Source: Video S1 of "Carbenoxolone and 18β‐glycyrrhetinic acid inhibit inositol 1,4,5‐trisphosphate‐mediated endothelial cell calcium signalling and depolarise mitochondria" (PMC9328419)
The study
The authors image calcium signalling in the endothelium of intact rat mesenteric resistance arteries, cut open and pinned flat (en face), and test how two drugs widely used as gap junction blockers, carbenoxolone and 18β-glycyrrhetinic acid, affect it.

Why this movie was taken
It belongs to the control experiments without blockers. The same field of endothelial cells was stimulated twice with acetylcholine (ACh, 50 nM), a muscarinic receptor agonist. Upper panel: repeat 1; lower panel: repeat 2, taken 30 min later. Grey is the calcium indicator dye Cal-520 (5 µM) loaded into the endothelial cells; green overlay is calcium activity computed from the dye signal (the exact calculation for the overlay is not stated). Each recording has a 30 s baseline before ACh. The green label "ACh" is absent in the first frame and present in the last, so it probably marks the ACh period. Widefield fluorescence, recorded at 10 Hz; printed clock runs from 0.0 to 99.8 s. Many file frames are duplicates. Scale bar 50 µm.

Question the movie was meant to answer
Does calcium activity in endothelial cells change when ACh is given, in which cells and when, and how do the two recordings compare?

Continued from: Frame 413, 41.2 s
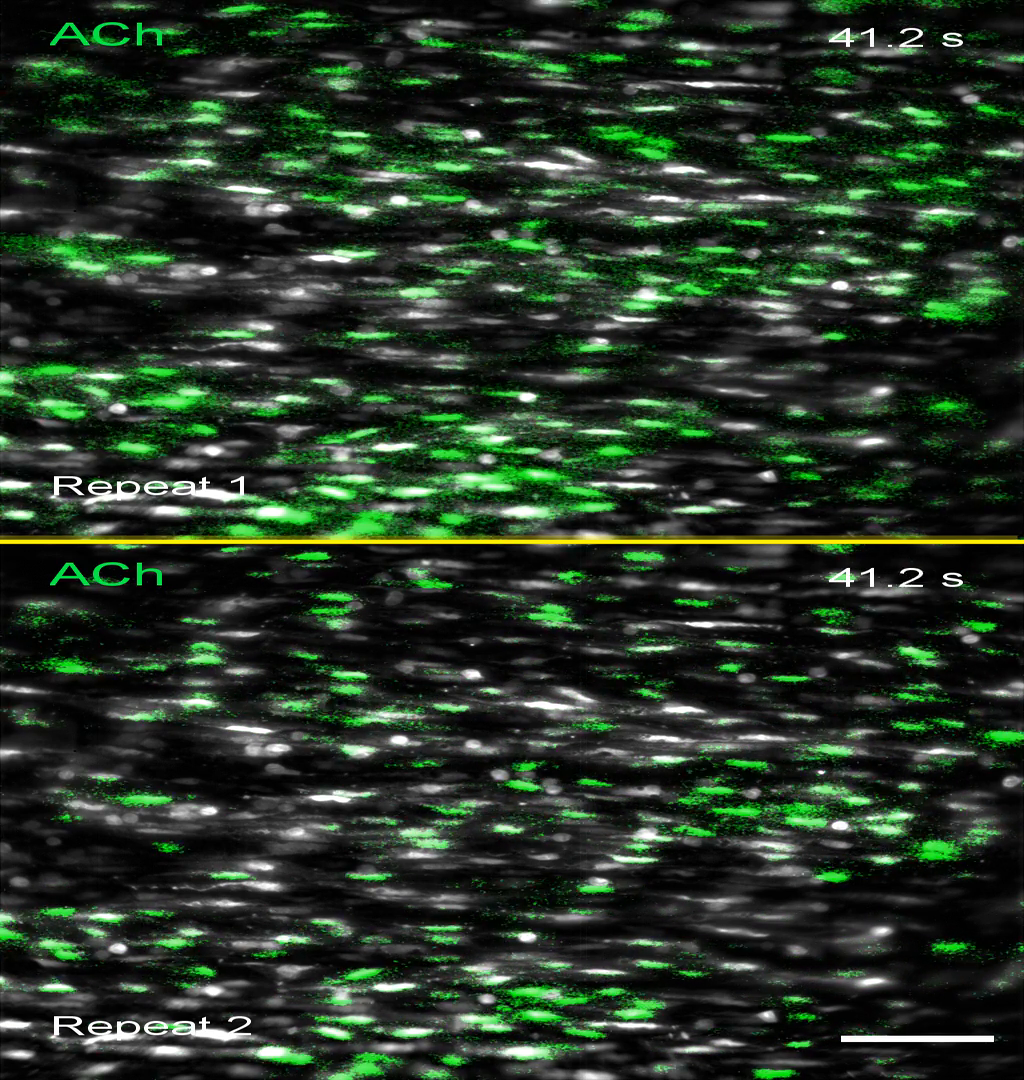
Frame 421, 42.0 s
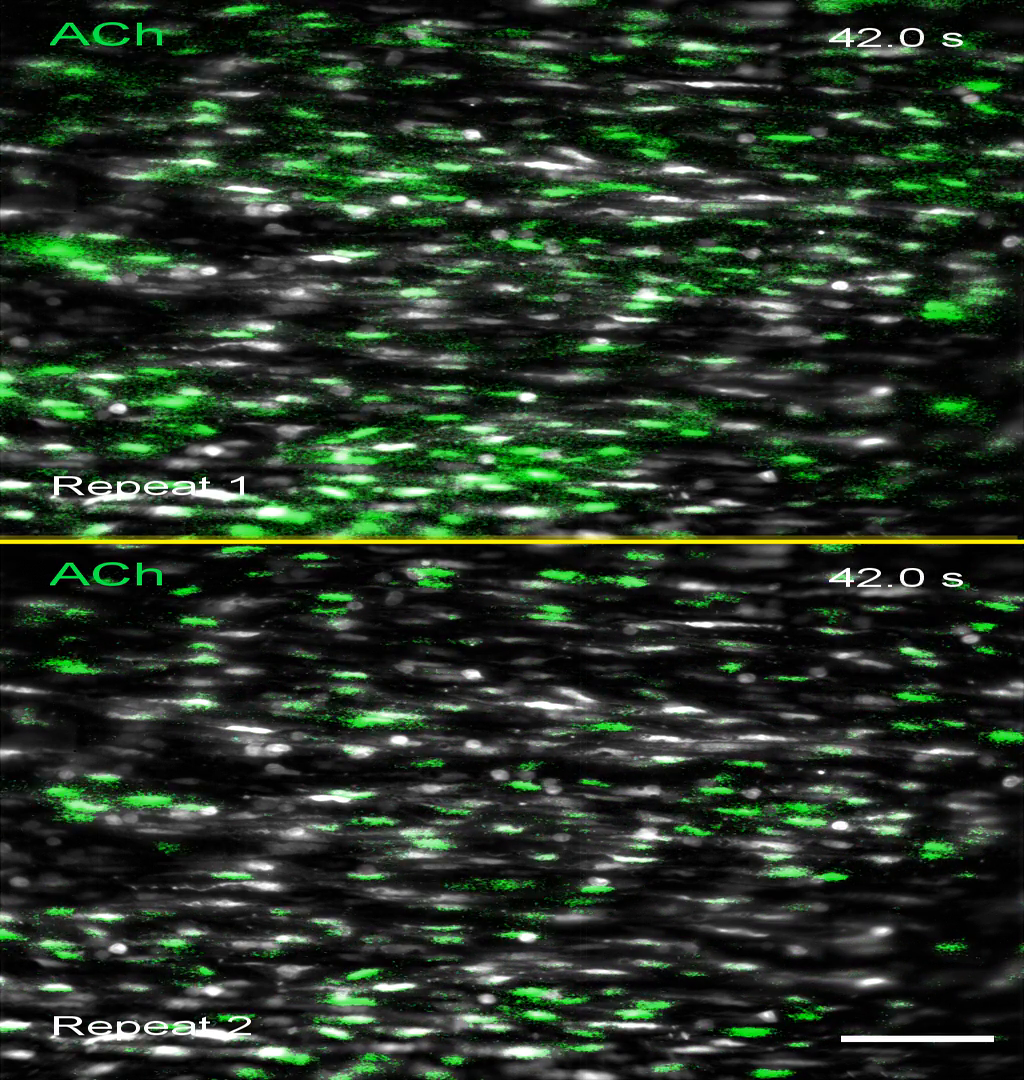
The endothelium's left-middle group now responds in repeat 2 as it did in repeat 1: the lead cell active from about 40.6 s is joined by a strengthening cluster of neighbours between about 41.6 and 41.8 s, faint at first and clear by 42.0 s. The lead cell is first both times, but what follows differs. In repeat 1 the lower neighbour preceded the patch beyond it by about half a second; in repeat 2 they start almost together, and a cell on the opposite side of the lead joins with them. A fixed route of spread would predict a steadier order, so independent thresholds, or coupling from the lead cell in several directions, fit at least as well. Only blocking coupling could separate these.

Recruitment also continues away from active groups. A lower-right cell switches on strongly in repeat 2, and near the upper right edge repeat 1 gains a cell that was already active in repeat 2. In the lower middle, one cell intensifies in both repeats almost together.

Meanwhile, overlay thins in repeat 2's right-of-centre and lower-middle groups, probably as calcium is pumped back into stores and out of the cells.

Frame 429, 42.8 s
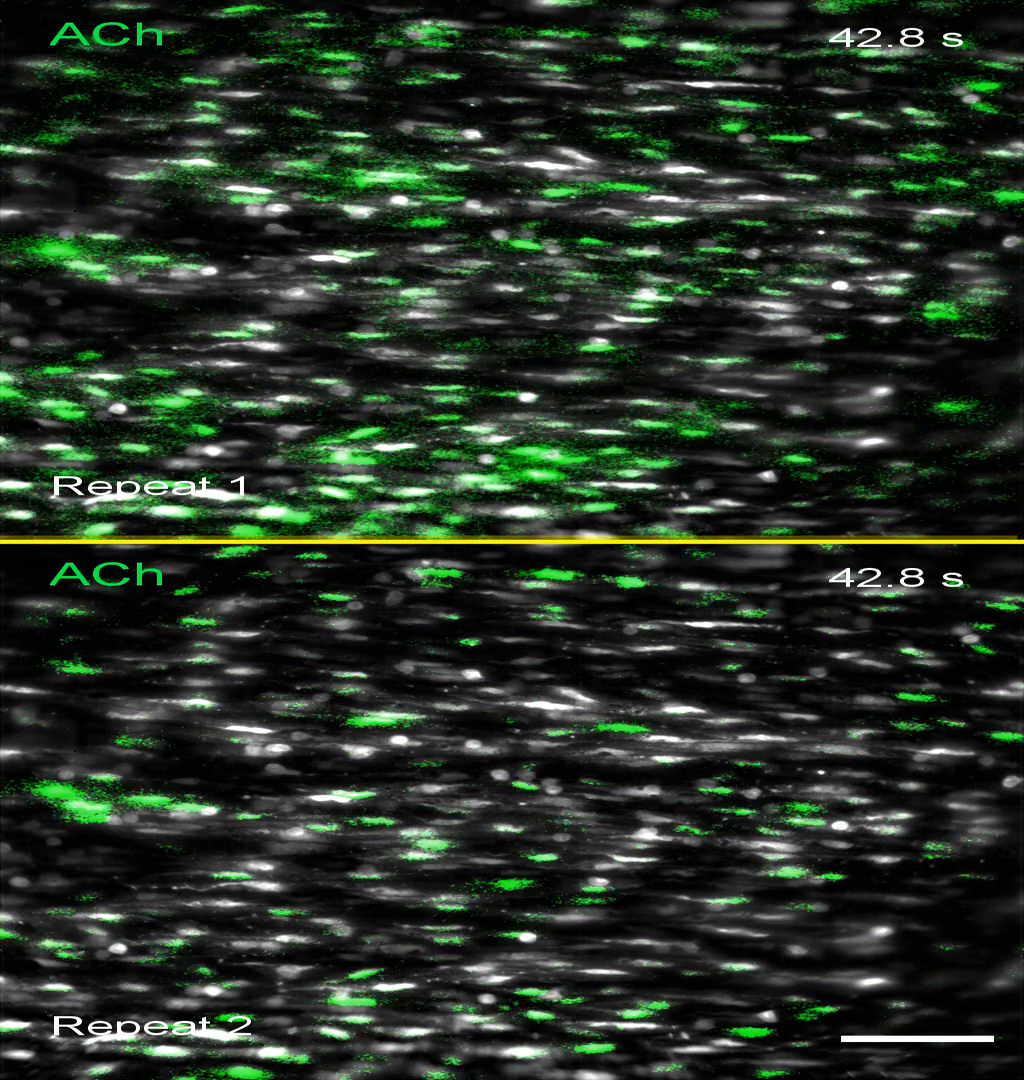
The endothelium is now well past its peak of simultaneous activity, which came at about 40 s in both repeats. The fall is steeper in repeat 2, where overlay fades from many right-of-centre, upper-left and lower-middle cells faster than new ones join; it retains about 40% of its peak extent against some 70% in repeat 1. The late left-middle group is the exception: in repeat 2 it strengthens and the cell on the far side of its lead stays strong, while the matching group in repeat 1, which started earlier, begins to thin. The same group therefore rises and fades in both repeats, with its maximum only about 0.6 s later in the second, consistent with a similar release-and-removal cycle running in each.

Elsewhere, repeat 1 follows. A cell at the right edge and one in the upper left-of-centre group brighten by 42.8 s, at sites already active in repeat 2. The repeats thus share many responders but not one timetable, probably reflecting local ACh delivery or chance in IP3-receptor opening.

In repeat 2, one cell just below centre turns from a diffuse to a compact, strong signal without a strongly active neighbour, favouring its own release over spread.

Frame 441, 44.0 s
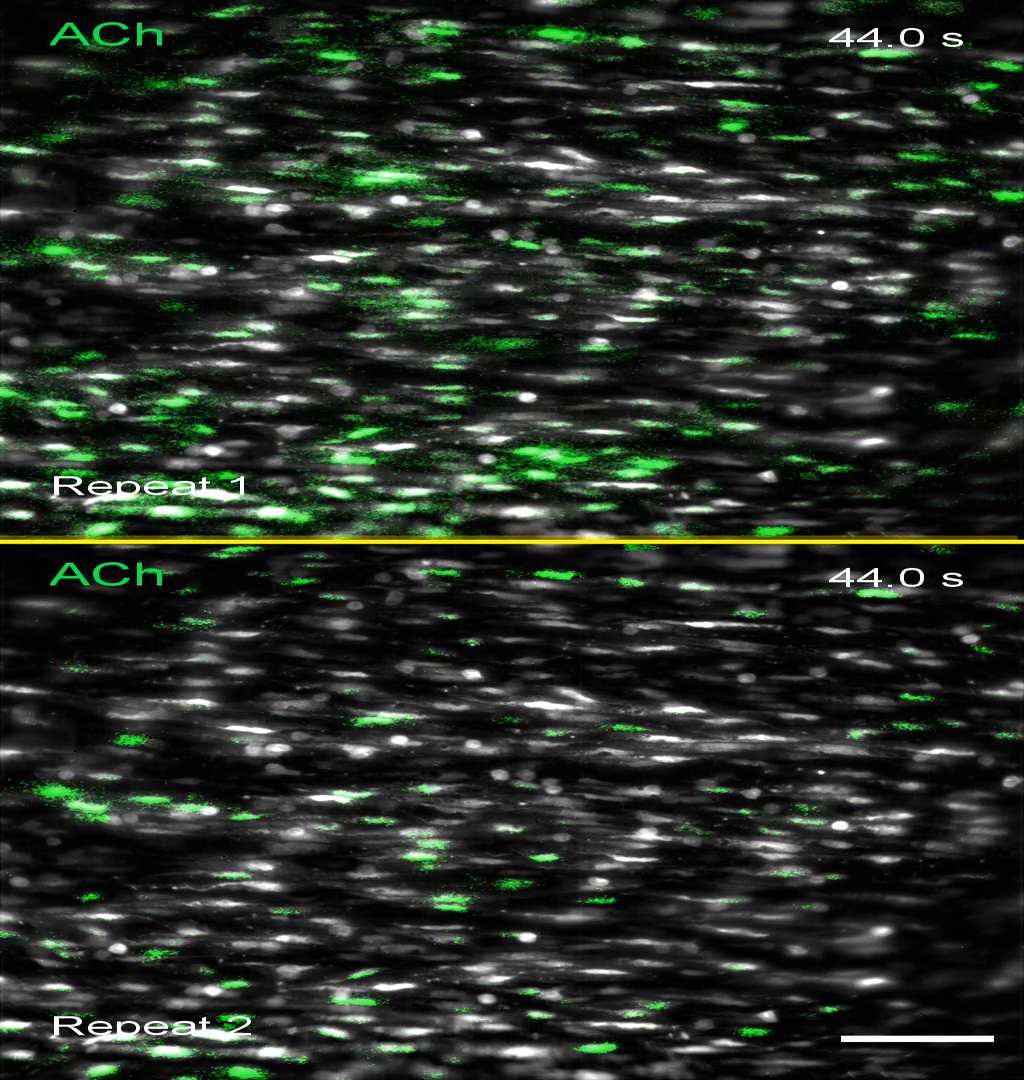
The endothelium keeps moving past its peak, with calcium activity fading in more cells than it starts in. Repeat 2 thins across the right half and left-middle group; repeat 1 loses the diffuse activity right of centre and much of its left-middle group, but stays more extensive, because each cell's first rise also lasts a little longer there.

The late responders in repeat 1 now follow repeat 2. Cells along the top edge, the upper right edge and in the upper left gain activity by 44.0 s at sites repeat 2 had already activated by 42.8 s. A cell just left of centre begins its first rise at about 43.5 s in repeat 1, roughly two seconds behind repeat 2, although the cells immediately above it fired at about 37 to 38 s in both repeats and are already quiet. A gap of several seconds between touching neighbours argues against prompt relay and favours its own slower IP3 build-up. Repeat 1 thus leads among many early cells but trails among several late ones, so its response is more drawn out rather than simply earlier.

Repeat 2 adds a small pair below centre, so recruitment has not ended.

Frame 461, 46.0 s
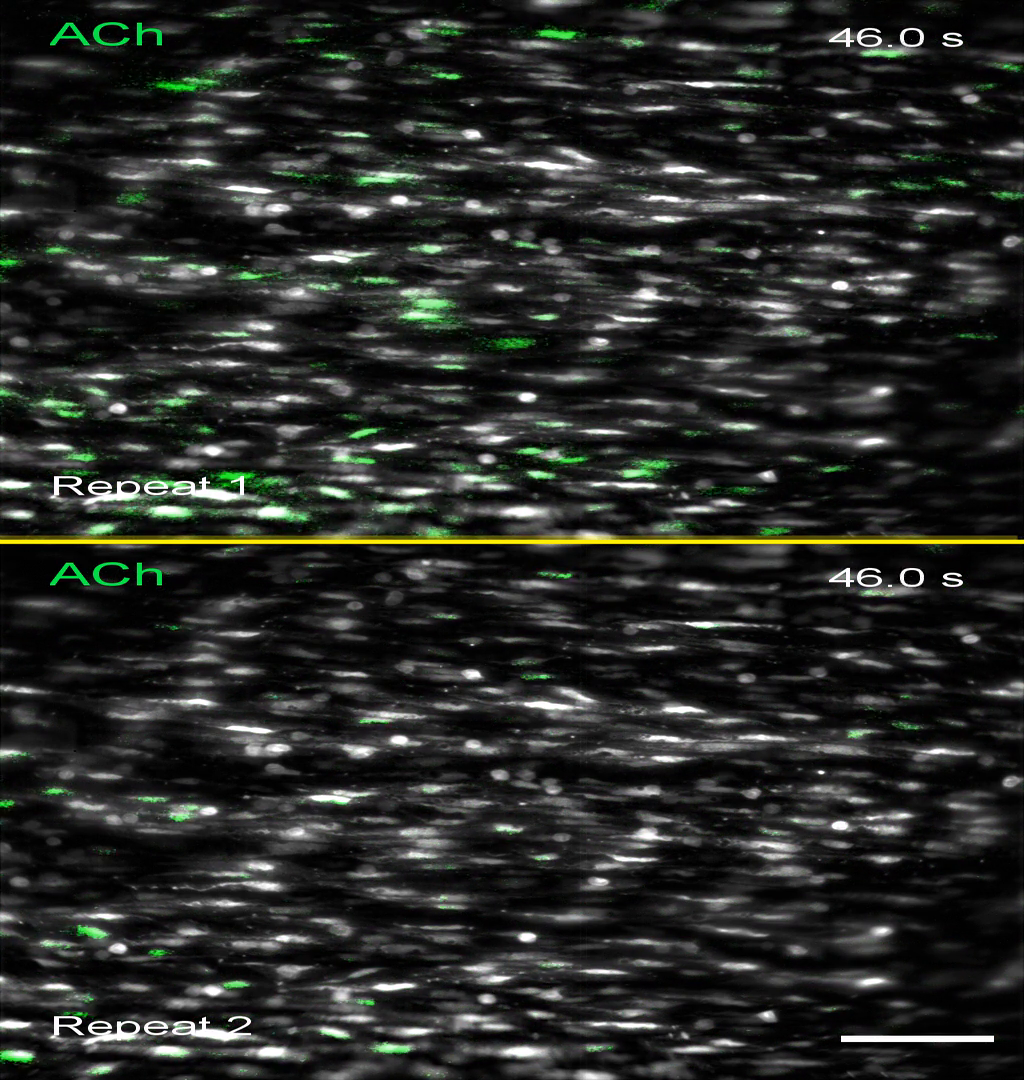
The endothelium is leaving its first synchronized response while ACh is still marked as present: activity now ends in far more cells than it begins. Repeat 2 falls to scattered, mostly weak cells by 46.0 s, under 1% of the field, and its left-middle row fades almost completely. Repeat 1 also thins, to about 4%, but keeps activity in the lower left and a group near the centre. Continued agonist with falling overlay fits store depletion, IP3-receptor inhibition and calcium removal. Calcium has probably fallen in these cells rather than merely stopped rising, because one lower-left cell in repeat 1 has shown overlay without a break for more than ten seconds, which a pure measure of rise could not do.

Repeat 1 still trails among late responders. The cell left of centre that began at about 43.5 s is at its strongest near 45 s, when its counterpart in repeat 2 is nearly silent. This supports stable cell identities with shifted timing.

Recruitment has slowed, not stopped. In repeat 1 an upper-left cell intensifies by 45.2 s, and in repeat 2 separate cells appear in the lower left and at its edge, probably from slow IP3 build-up or a second release.

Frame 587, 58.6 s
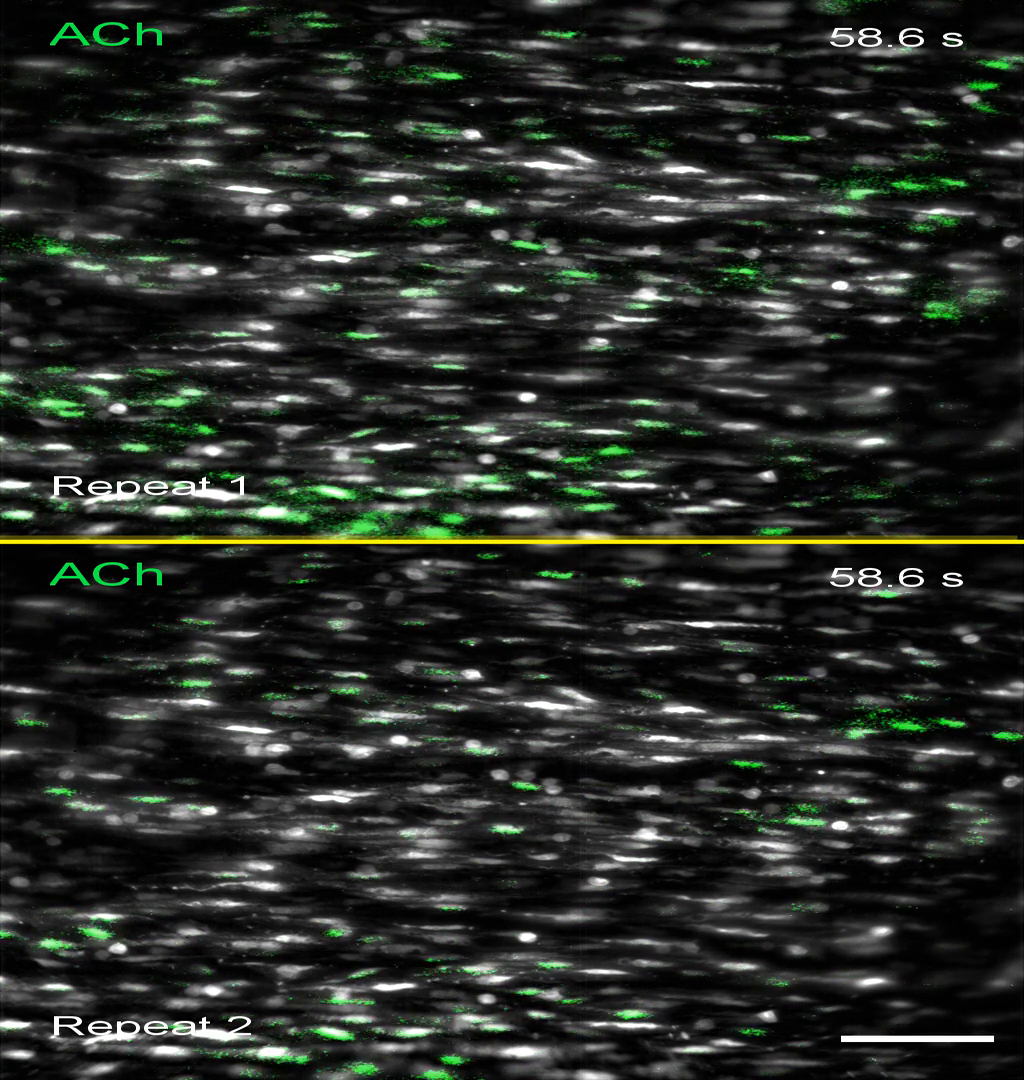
The endothelium is now entering a second, looser round of calcium activity while ACh remains present. Overlay drops to a low at about 46 s in repeat 2 and 48 to 49 s in repeat 1, then rebuilds in both by 52 to 54 s. By 58.6 s it is spread over the field but sparse, about a fifth of the first peak in each repeat. Renewed release under steady agonist fits IP3 receptors recovering from calcium inhibition and pumps refilling the stores, with calcium entry probably helping. The first rise was brief, about 3 to 4 s at half height in a typical cell, and the second is smaller and less synchronized, as expected if cells recover at their own pace.

Activity shifts between regions: in repeat 1, an upper-left row peaks at 52 to 54 s and thins by 58.6 s, while the lower-middle cells strengthen, suggesting separate local cycles. The upper right-hand group is active again in both repeats. A site near the right edge fires in repeat 2 at about 54.5 s but in repeat 1 only by 56 to 57 s, so shared sites again keep different timing. Repeat 1 stays more extensive.

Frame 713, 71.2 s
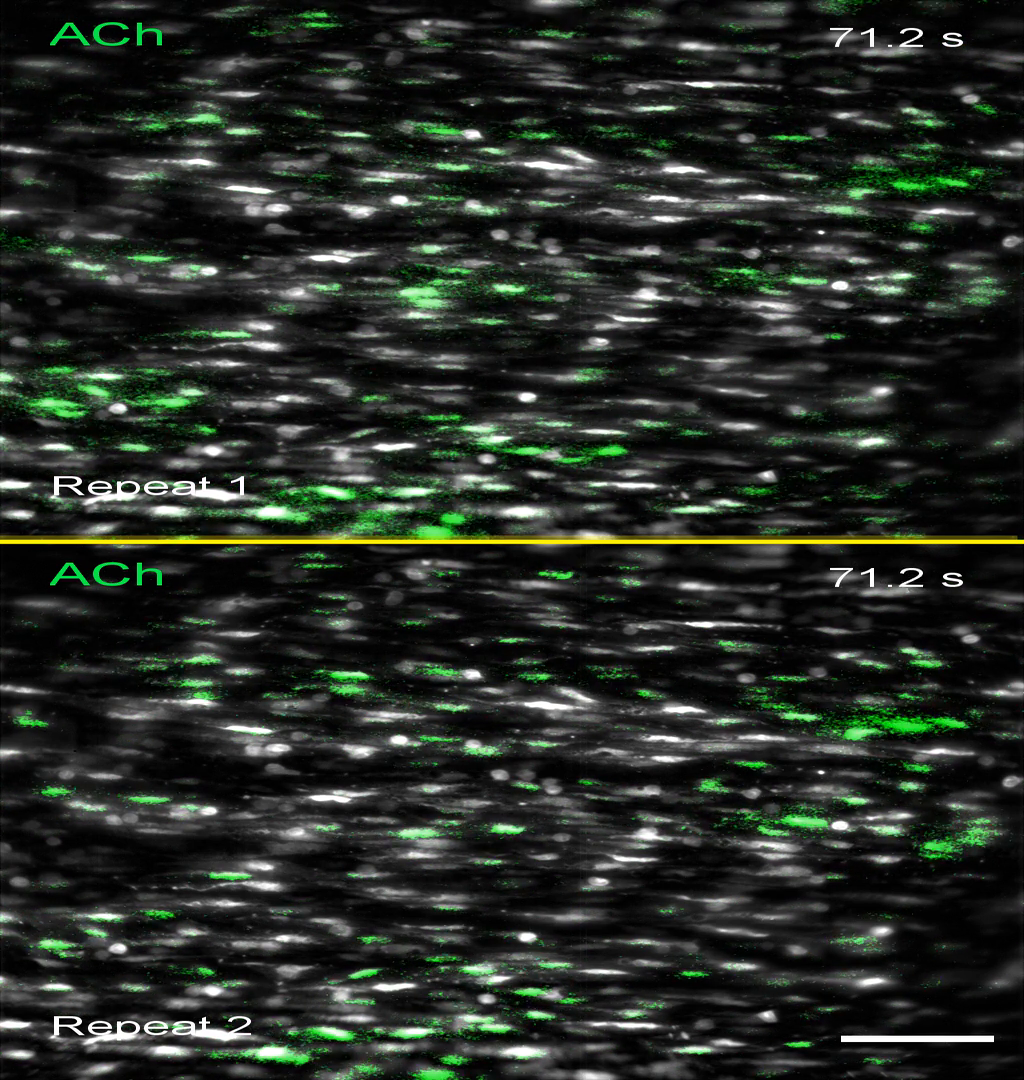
The endothelium now cycles region by region under continued ACh, with groups firing, falling quiet and firing again. In repeat 1, the upper-left row that peaked at 52 to 54 s rebuilds from 62.8 s, peaks at 64 to 66 s and thins by 71.2 s. A small lower-middle row is active at 58.6 s, goes quiet near 65 s, then returns by 71 to 72 s. Recurrence after roughly 12 to 14 s fits repeated IP3-driven release and refilling, and different phases suggest that no single pacemaker drives the whole layer.

Cells within one group also behave differently. In the lower left of both repeats, one cell keeps a sustained signal throughout while a cell close by gives separate pulses and falls silent between them, at about 56.6 and 70.6 s in repeat 1 and 53.8 and 67.0 s in repeat 2. Sustained calcium and oscillation thus coexist side by side, probably reflecting different balances of release, entry and pumping.

A group left of centre strengthens in repeat 2 by 64.8 s but in repeat 1 only by 69.2 s. Repeat 2 also gains activity in the upper-right and right-edge groups by 69.2 to 71.2 s, narrowing the difference in extent. The repeats share sites more than phase.

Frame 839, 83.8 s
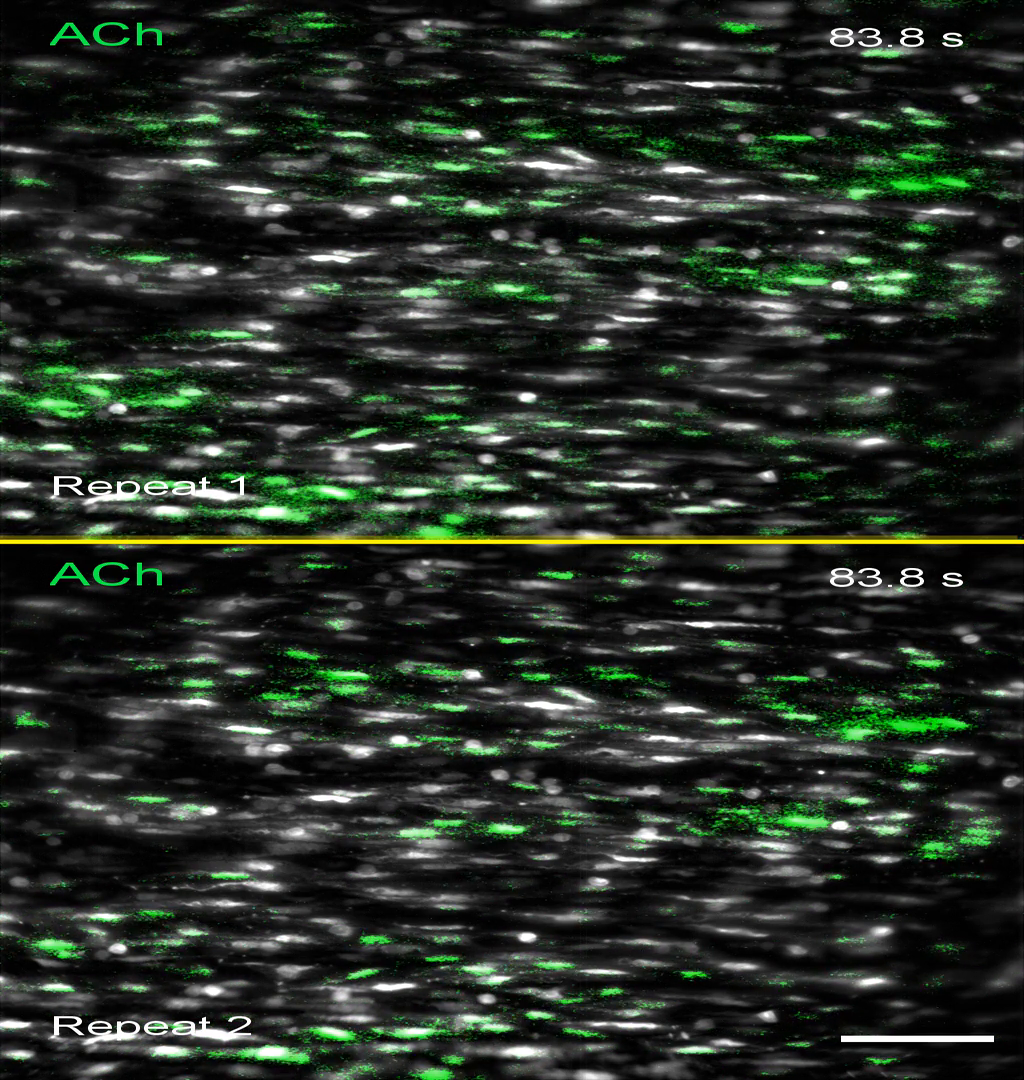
The endothelium keeps cycling under continued ACh, with no sign of the response ending; by 83.8 s the overlay is more extensive than at any time since the first peak. In repeat 1, an upper-left cell switches on by 75.4 s, the pair beside it peaks at about 78 s, and cells further along the vessel axis strengthen by 79.6 to 81.6 s. With peaks at 52 to 54 s and 64 to 66 s in this pair, the roughly 12 to 13 s interval probably reflects repeated IP3-driven release and refilling. The order could be spread or staggered local cycles. The same pair in repeat 2 fires at about 72 to 74 s, falls back, and is strengthening again by 83.8 s, so it cycles on a similar interval but out of phase with repeat 1.

Neighbours can also behave differently: left of centre in repeat 1, a group fades by 75.4 s and partly returns by 83.8 s, while the cell beside it stays active throughout. Coupling, if present, therefore does not impose one rhythm.

The lower-left group in repeat 1 thins around 75 to 78 s, then rebuilds, as pulsing cells rejoin a cell with sustained activity. The upper right-hand group strengthens toward 83 s in both repeats.

